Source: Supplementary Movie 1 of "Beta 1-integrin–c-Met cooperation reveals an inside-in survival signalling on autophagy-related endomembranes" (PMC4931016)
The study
The authors use cultured cells, mice and zebrafish embryos to ask whether and where in the cell c-Met, the receptor for hepatocyte growth factor (HGF), and β1-integrin, an adhesion receptor subunit, work together.

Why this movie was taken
It is part of the live confocal imaging of the two receptors after HGF is given. The cells are β1A cells: β1-integrin-null GD25 cells made to re-express β1-integrin. They were transfected with α5-integrin-GFP (green; α5 pairs with β1 to form the major fibronectin receptor) and 24 h later given fluorescent HGF (HGF-AlexaFluor-555, red; it marks ligand-bound c-Met) for 10 min, then washed three times. Overlap of green and red appears yellow. Single merged view. Filming began 30 min after HGF and lasted 22 min. The methods give 14 s intervals and 1.1 µm sections for live confocal imaging, but 47 frames over 22 min suggests about 28 s per frame, so the interval is unsure. No scale bar or clock is visible.

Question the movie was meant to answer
Where are the HGF and α5-integrin signals in the cell, and how does each move over time relative to the other?

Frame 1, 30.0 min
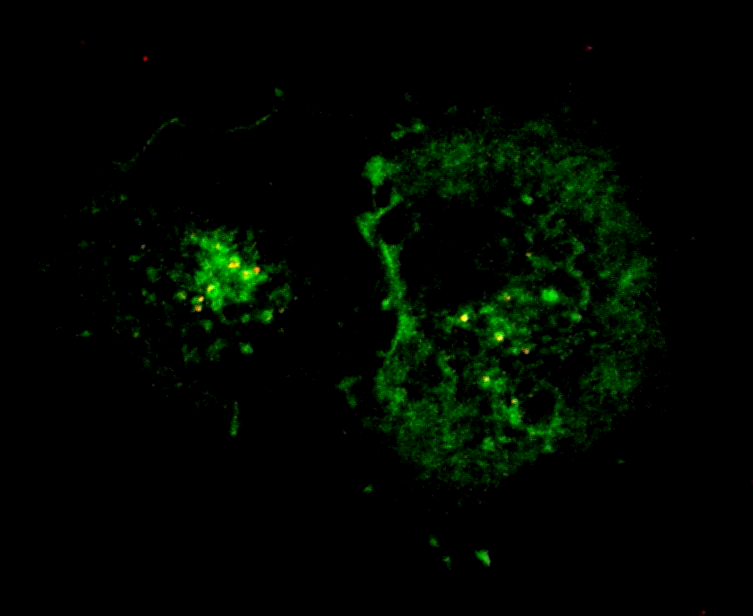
These two β1A fibroblast-like cells carry two receptors that share an endocytic system. α5β1-integrin grips fibronectin and is normally internalised and mostly recycled to the surface. c-Met, once bound by HGF, is drawn into endosomes, where in other cells it keeps signalling before being recycled or degraded. The 10 min HGF pulse and washes should leave mainly one ageing cohort of ligand, so the movie can ask whether HGF-bound c-Met and α5-integrin travel together.

At 30 min, the HGF visible in the cells is already internal: it sits in a few discrete spots, with no continuous labelling of the cell edge. In one cell these spots lie in and beside a dense central α5 cluster, probably pericentrosomal endosomes, perhaps with Golgi. In the larger neighbour they gather beside an α5-poor area, likely the nucleus, while α5 also spreads through a fine mesh and along the edge facing the first cell. That mesh could be plasma membrane or newly made protein in the ER.

Most HGF spots coincide with α5, though some are HGF-rich, and much α5 has no detectable HGF. Overlap in a 1.1 µm section allows shared endosomes but cannot exclude adjacent ones, especially within the crowded cluster; moving together would be stronger evidence.

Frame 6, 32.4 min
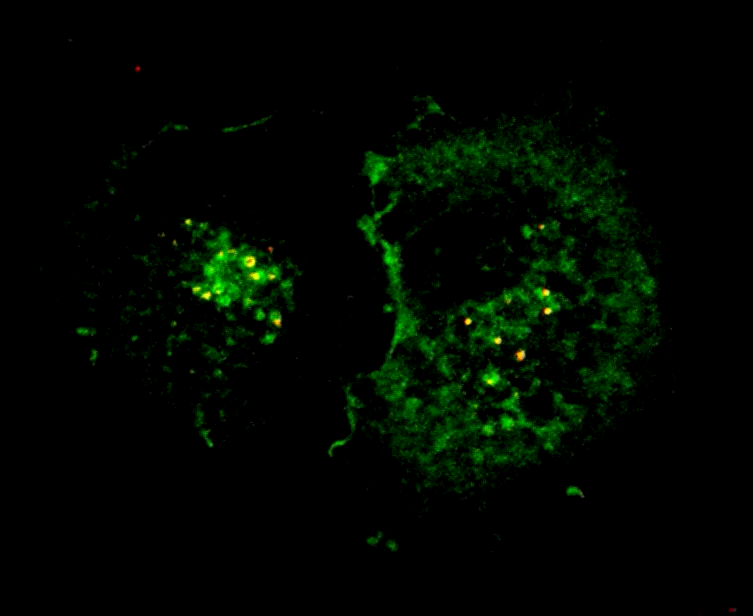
Some α5-integrin and HGF-bound c-Met now look like shared cargo of the same endosomes, rather than just crowded neighbours. In the larger cell, two HGF spots beside the probable nucleus keep their α5 signal while shifting only slightly over more than two minutes, which chance overlap would rarely produce. Slow drift suggests tethered or locally jostling endosomes. Further HGF spots appear on the far side of this region, either carried there or entering the thin optical section.

In the smaller cell, the α5 cluster resolves into separate vesicles, some ring-shaped with α5 along the rim, which favours endosomes over Golgi for at least part of it. One ring carries both labels, while others have little or no HGF, so sharing is partial.

At the cell margins, α5-rich membrane is more mobile: the larger cell shows a thin process lengthening into the gap between the cells, without detectable HGF. This is probably protrusion or ruffling, though focus could contribute.

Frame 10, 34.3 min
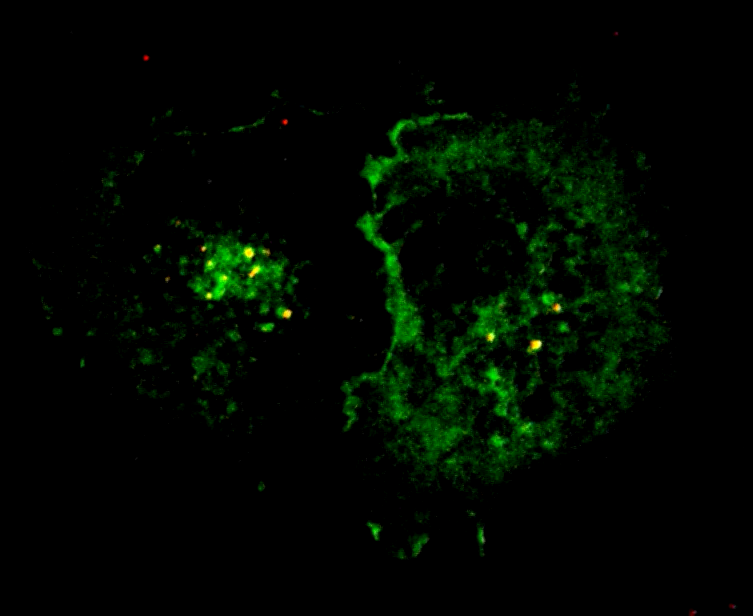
The brightest HGF-positive endosome in the larger cell holds on to its α5-integrin as it drifts a short distance and changes shape, strengthening the case for shared cargo. HGF and α5 are slightly offset within it at times, which could mean separate subdomains, two touching endosomes, or movement between the two channel exposures. A second double-labelled spot also persists close by.

Other HGF spots beside the probable nucleus fade or vanish within about a minute, leaving three prominent ones. Degradation is unlikely to act so abruptly, so they probably left the thin section, although fusion is possible. In the smaller cell, most HGF spots stay within the α5 cluster, but one works out to the edge facing the neighbour and looks double-labelled by 34.3 min.

HGF is not confined to the centre. A bright HGF spot with almost no α5 appears at 33.3 min just inside the smaller cell's upper margin and stays there. It could be a peripheral endosome without much integrin or ligand stuck to the surface; HGF specks also lie outside the cells.

The thin process noted earlier has shortened, while a new α5-rich fold extends along the larger cell's upper margin, without detectable HGF. This favours transient ruffling over sustained protrusion.

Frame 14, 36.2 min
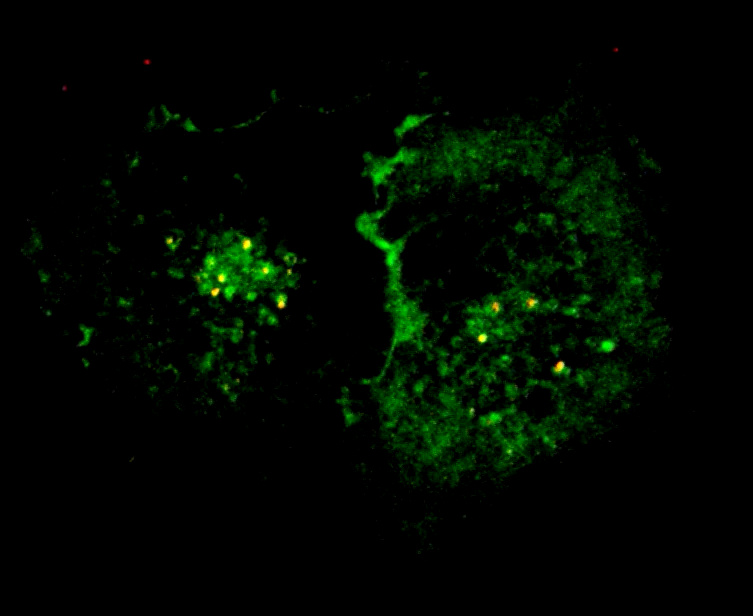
HGF-bound c-Met and α5-integrin now make a directed move together, stronger evidence of shared transport than the earlier slow drift. The brightest double-labelled endosome in the larger cell hardly moves at first, then jumps outward, away from the probable nucleus, within about half a minute, looks stretched, and soon stops. Stop-and-go movement like this is typical of motor-driven runs on microtubules, but neither is labelled here. A second double-labelled endosome nearby stays almost still, so the whole cell did not simply shift.

The HGF-rich spot beside the nucleus dims and then brightens again, and another, also with α5, becomes about as bright, supporting passage through the thin section rather than HGF degradation. A bright α5 vesicle without detectable HGF appears farther out and persists, so α5 also occupies separate compartments.

In the smaller cell, double-labelled endosomes remain in and around the central cluster. Two HGF-rich spots with much less α5 lie along its upper margin at 34.8–35.3 min, shift the same way along it, and are gone by 35.7 min. They could be peripheral endosomes or ligand on the moving membrane, and show that some HGF is found away from the shared compartment.

The larger cell's upper fold has shrunk to a compact patch, consistent with a transient ruffle.

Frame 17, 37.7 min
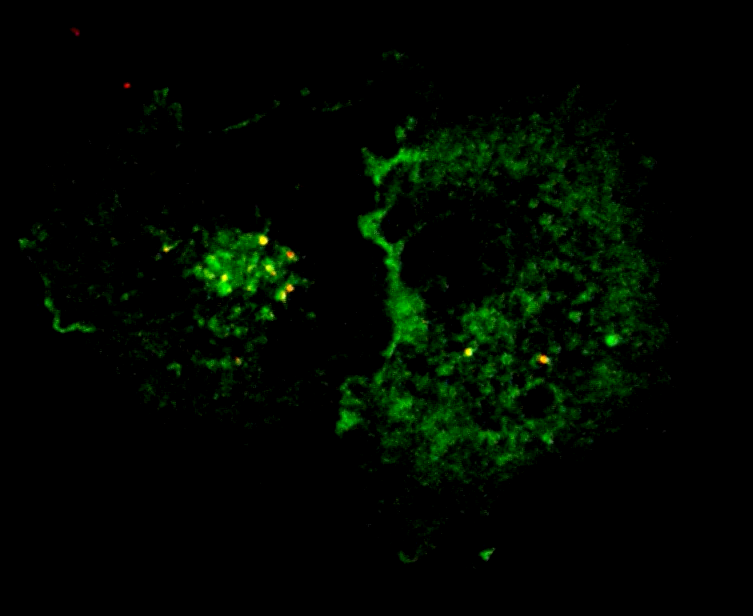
The two prominent double-labelled endosomes in the larger cell now move independently, each keeping α5-integrin and HGF together. The brightest pauses, then returns inward, reversing most of its earlier outward run and stretching as it moves. The second then shifts away from the probable nucleus. Opposite moves rule out whole-cell drift, and reversal suggests bidirectional motor transport, perhaps dynein competing with kinesin, rather than committed delivery to the surface. The α5 vesicle without detectable HGF barely moves.

The HGF spots beside the nucleus dim, partly return and vanish again, further supporting passage through the thin section.

In the smaller cell, one double-labelled endosome drifts steadily along the cluster's upper side toward the neighbour. At the cluster's edge, an HGF-rich spot now sits beside an α5-rich one where the labels overlapped before; this could be sorting of the two receptors, or two endosomes separating.

The smaller cell's far margin extends an α5-rich fold, without detectable HGF, so ruffling is not confined to the larger cell.

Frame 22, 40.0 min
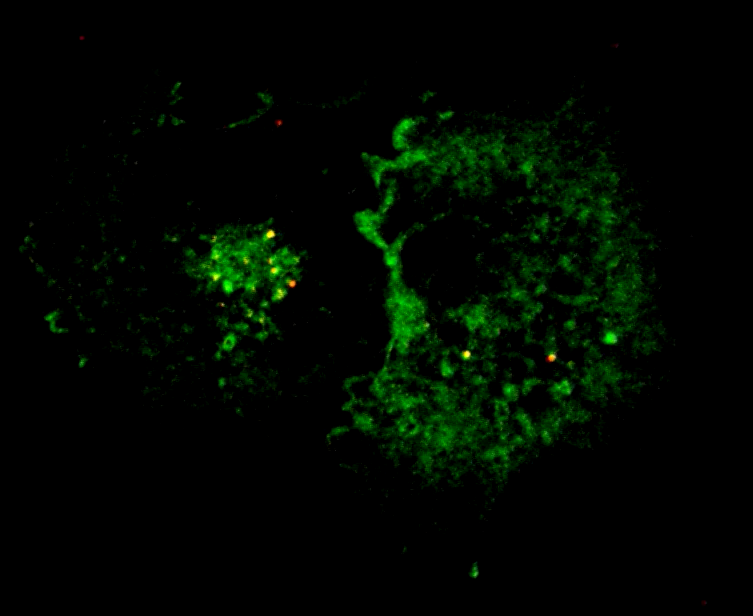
The brightest double-labelled endosome in the larger cell resumes stop-and-go movement. It creeps inward, pauses, makes a shorter outward run within about half a minute around 39 min, then eases back, with HGF and α5-integrin staying together through these reversals. Its net displacement is small, which fits bidirectional motors or tethering better than delivery to the surface. Its HGF-rich side also shows when it is nearly still, so motion between exposures explains the offset less well; subdomains or touching endosomes remain possible. The second endosome only jostles, and the α5 vesicle without detectable HGF stays put.

Beside the edge facing the smaller cell, a faint HGF spot brightens, gains visible α5 and fades, probably crossing the section.

In the smaller cell, the upper double-labelled endosome edges outward by 38.1 min and then holds at the cluster's rim. A faint spot carrying HGF and some α5 travels the other way, from the cytoplasm below toward the cluster until 39.1 min, as late-arriving endosomes carried to the cell centre would. The adjacent HGF-rich and α5-rich spots remain neighbours at a fluctuating distance, so sorting is still unproven. The far-margin fold collapses within about a minute, while a curled α5-rich fold grows on the larger cell's upper margin, again like ruffling.

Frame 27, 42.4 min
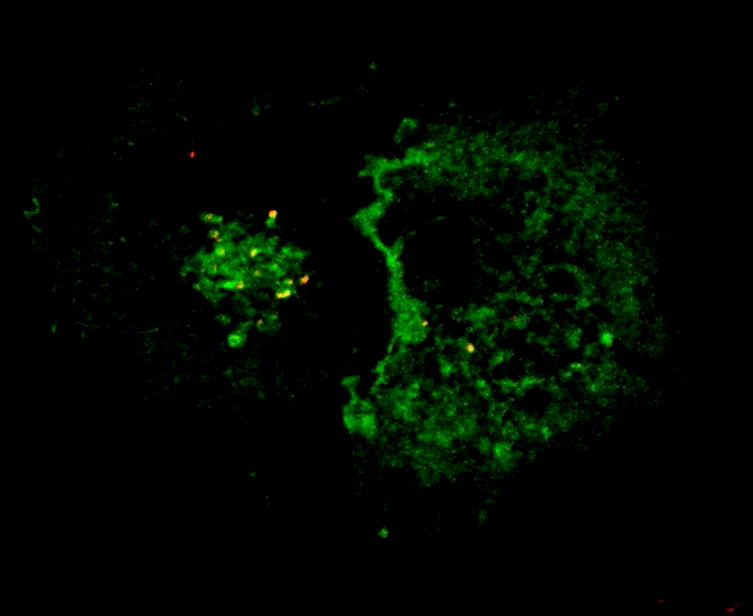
HGF-positive endosomes in the larger cell come and go near the nucleus, and at least two may briefly join. The brightest double-labelled signal vanishes at 40.5 min. At 41 min two spots appear nearer the nucleus, one double-labelled and the other HGF-rich. They need not be the lost endosome split in two: the double-labelled one lies much closer to where a perinuclear HGF spot was last seen at about 37 min than to the place where the brightest signal was lost. The two give way to one elongated, two-lobed body, then a compact double-labelled spot, and only faint HGF remains by 42.4 min. Docking or brief fusion could explain this, but so could several endosomes crossing the thin section. The second endosome dims and recovers with both labels while barely moving.

In the smaller cell, the upper double-labelled endosome leaves the cluster by 41 min, then pauses with α5 trailing on its inner side. The HGF-rich spot at the cluster's edge darts out, returns and creeps out again; it now shows some α5, and its neighbour carries HGF, which weakens the idea of clean sorting.

Folds without detectable HGF keep turning over: one at the larger cell's lower corner extends, curls and collapses into a patch within two minutes.

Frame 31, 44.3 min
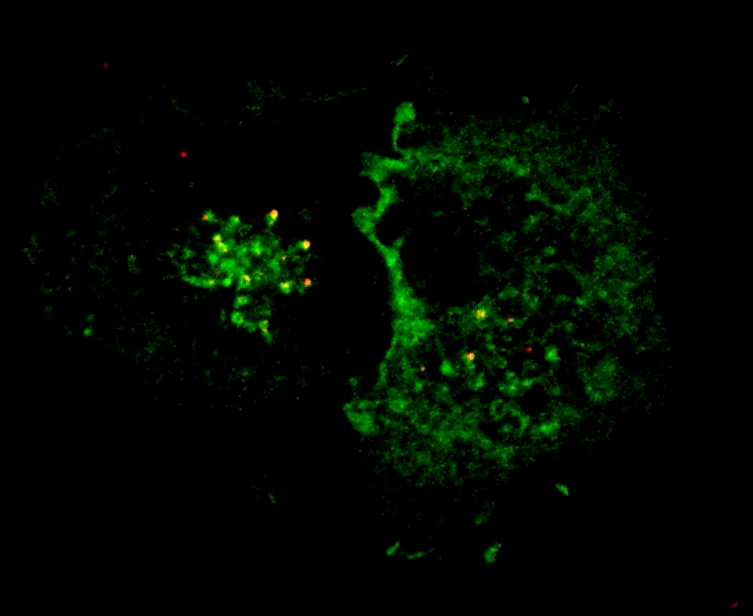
Α5-integrin and HGF-bound c-Met keep sharing endosomes that move independently. In the larger cell, a double-labelled endosome shows beside the nucleus by 43.4 min and persists. It lies well away from where the compact spot was lost, so it is probably another endosome entering the thin section. The second endosome shifts sideways and returns. A small endosome carrying HGF and some α5 makes the clearest run, down along the inner side of the edge facing the smaller cell, starting after 42.9 min. It stays inside the cell, so this is not delivery to the surface. The α5 vesicle without HGF leaves its long-held place by 43.4 min; a similar one farther inward may be the same.

Some HGF has no visible α5 partner: a spot beside the inner α5 vesicle at 44.3 min, and another in the smaller cell, between its upper margin and the cluster, which barely moves from 42.4 min. Sharing is therefore partial for HGF as well as for α5.

In the smaller cell, another double-labelled endosome appears at the cluster's neighbour-facing edge by 42.9 min and stays near the upper one, which has stalled with its α5 tail. The HGF-rich spot stays just outside the cluster, while its neighbour looks increasingly α5-rich, so sorting remains possible.

The larger cell's upper fold extends into a stalk with a swollen α5-rich tip, without detectable HGF.

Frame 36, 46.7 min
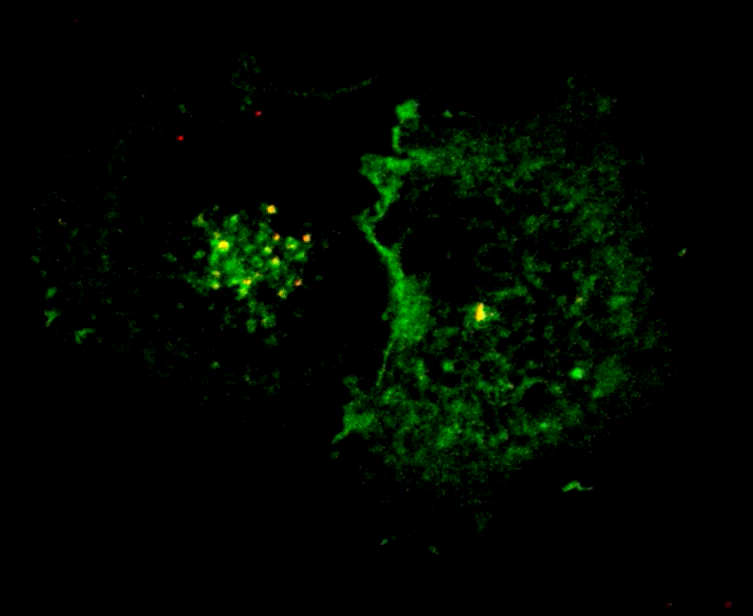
HGF-bound endosomes in the larger cell now appear to meet beside the nucleus. The persistent double-labelled endosome there barely moves until 46.3 min, when an HGF-rich spot abuts it. By 46.7 min they form one brighter, elongated body carrying both HGF and α5-integrin. Docking or early fusion would explain the shape. However, its total HGF signal more than doubles from 45.8 to 46.7 min and exceeds what the two parts showed together at 46.3 min, so more material has probably also risen into the thin section.

The second endosome probably runs outward by 44.8 min, turns back by 45.3 min, then leaves the section; it could have joined the perinuclear body, but its path is not seen. A bright α5 vesicle without detectable HGF also goes back and forth, ending farther out, so shuttling is not peculiar to HGF-carrying endosomes.

In the smaller cell, the HGF-rich spot returns to the cluster's edge by 45.3 min with visible α5, further weakening the case for one-way sorting. The two outer double-labelled endosomes largely hold position.

α5-rich folds still turn over without detectable HGF: the larger cell's lower corner extends a new tip, while patches below it curl and shrink.

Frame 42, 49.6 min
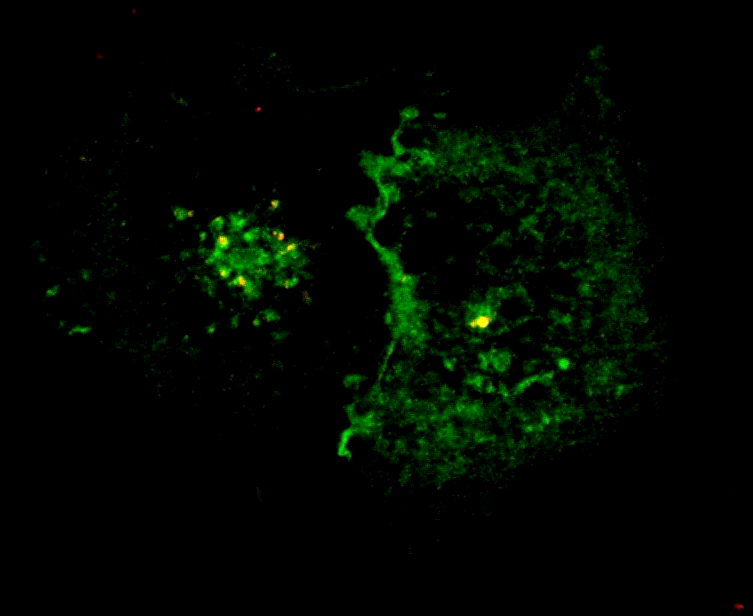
HGF-bound c-Met and α5-integrin remain together in the body that formed beside the larger cell's nucleus, which favours lasting association over a chance crossing. An HGF-rich bump still shows on it at 47.2 min, and by 48.2 min the body is more compact. Both labels are saturated in its core, so mixing of contents cannot be judged. It then only drifts and changes shape, and a small lobe at 49.6 min means tethered endosomes remain possible.

A separate double-labelled endosome on the far side of the nucleus, in the section since 46.3 min, makes a longer outward journey toward the larger cell's outer edge, with one brief setback, and fades short of it by 48.7 min. In other cells, HGF-driven outward movement of Rab4-positive endosomes, a compartment Met enters, needs the microtubule-tip protein CLIP-170 (PMC6519375); whether this one reaches the surface is not seen.

The α5 vesicle without detectable HGF creeps inward. An α5 arc nearby lines a round α5-poor space visible since the start, probably a vacuole's membrane.

In the smaller cell, an HGF spot holds at the cluster's edge facing away from the neighbour. A larger α5 body comes to lie on its outer side by 49.6 min, so docking is likelier than an outward run. The HGF-rich spots on the neighbour-facing edge fade by 49.6 min, probably leaving the section.

The larger cell's lower corner loops, extends a hook by 49.1 min and thickens, without detectable HGF.

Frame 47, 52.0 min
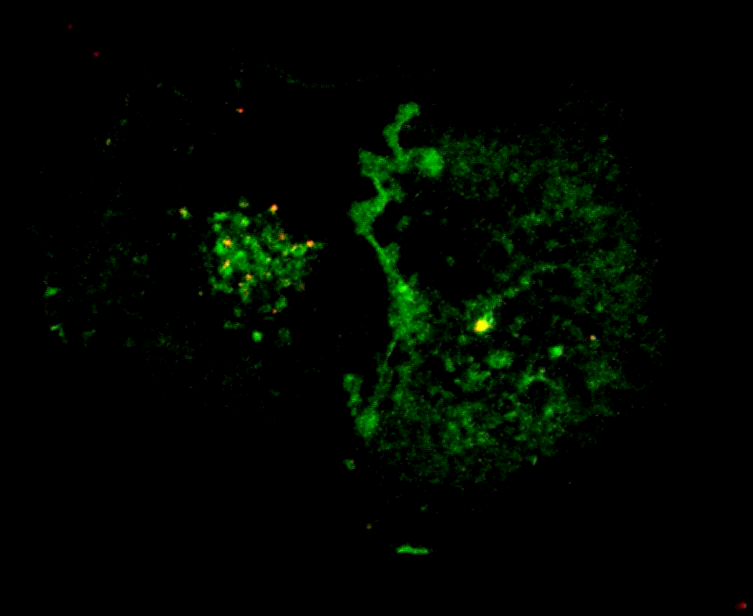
Α5-integrin and HGF-bound c-Met end the movie still together inside the cells. The large body beside the larger cell's nucleus loses its small lobe and stays compact and double-labelled, barely moving. Its HGF signal stays nearly constant, so association is lasting, but fusion and very tight docking look the same at this brightness. An α5 strand without detectable HGF becomes longer beside it, along the nuclear border; it could be a sorting tubule, but ER or membrane entering the section is equally possible. An HGF-rich endosome appears nearby at 50.1 min and fades by 51.5 min. A separate, faint double-labelled one appears farther out at 51 min, before the first is lost, so this is not one endosome travelling outward.

In the smaller cell, an HGF-rich spot returns at the neighbour-facing edge and then shows α5, supporting passage through the section. On the opposite side, the HGF spot and its α5 partner stay side by side and edge slightly outward. An HGF-rich spot with little α5 drifts along near the upper margin, so a minority of HGF is still peripheral.

The lower-corner hook collapses by 50.6 min. Over 22 minutes, sharing is partial but persistent, with no visible bulk delivery of HGF to the surface; signalling itself is not shown.

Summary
C-Met that has bound HGF is taken into endosomes, and α5β1-integrin cycles through an overlapping endosomal system, so one vesicle can carry both. At 30 min after HGF, the visible ligand in the cells was already in internal spots, most of them containing α5. The smaller cell kept its spots mostly in and around a central α5 cluster, while the larger cell scattered them beside its probable nucleus.

From 34 to 40 min, double-labelled endosomes in the larger cell paused, ran outward and reversed independently, as bidirectional microtubule motors would produce. From 41 min, several spots approached, separated or crossed the thin section, and one double-labelled endosome travelled outward from 46.3 min before fading at 48.7 min. By 46.7 min an HGF-rich spot had met a double-labelled endosome beside the nucleus, and the bright body that formed kept both labels to 52 min, suggesting fusion or tight docking, with more material rising into focus. In the smaller cell, a few endosomes edged out of the cluster and stalled, and a few HGF-rich, α5-poor spots lay at or near its upper margin from 33.3 min. α5-rich folds at the margins grew and collapsed throughout, without detectable HGF.

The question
HGF and α5-integrin share a subset of internal endosomes and move together in them: about four in five HGF spots across the movie coincide with bright α5, far more than crowding would give. Much α5 lies in mesh, margins and vesicles without detectable HGF, and some HGF has little α5. The movie answers this partly. Location is fairly clear at 30.0, 36.2 and 52.0 min. Joint movement is best shown by the run and reversal around 35–38 min, the renewed movement up to 40.0 min, and the outward run around 46–49 min; 46.7–52.0 min shows lasting association. One thin section in two cells, filmed about every half minute, cannot establish complete routes, receptor binding or signalling. HGF marks ligand, not c-Met directly.

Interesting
First, the larger cell goes from several HGF spots to mainly one bright double-labelled body beside the nucleus. This could be endosome fusion during maturation, but I am unsure: its HGF signal grew beyond that of the visible parts, and its labels are saturated. Fast volumetric imaging with Rab5, Rab7 and Rab11 markers, plus electron microscopy, would test it.

Second, a bright α5 vesicle without detectable HGF rests for minutes, then shuttles (clearest around 44–47 min), while some HGF spots near the smaller cell's upper margin carry little α5. Motility therefore probably does not require both cargoes, although undetected label or surface-bound ligand is possible. Tracking both kinds with a surface acid wash, and after microtubule depolymerisation, would test this.

Third, α5-rich margin folds turn over within minutes without detectable HGF, for example at the larger cell's lower corner around 49–51 min. They could be ruffles that internalise integrin, as macropinocytosis is reported to do in other cells (PMC8236918). I am fairly confident of the turnover, but not of its cause or function. Filming before HGF, with a c-Met inhibitor, an actin marker and photoactivatable α5, would separate these possibilities.

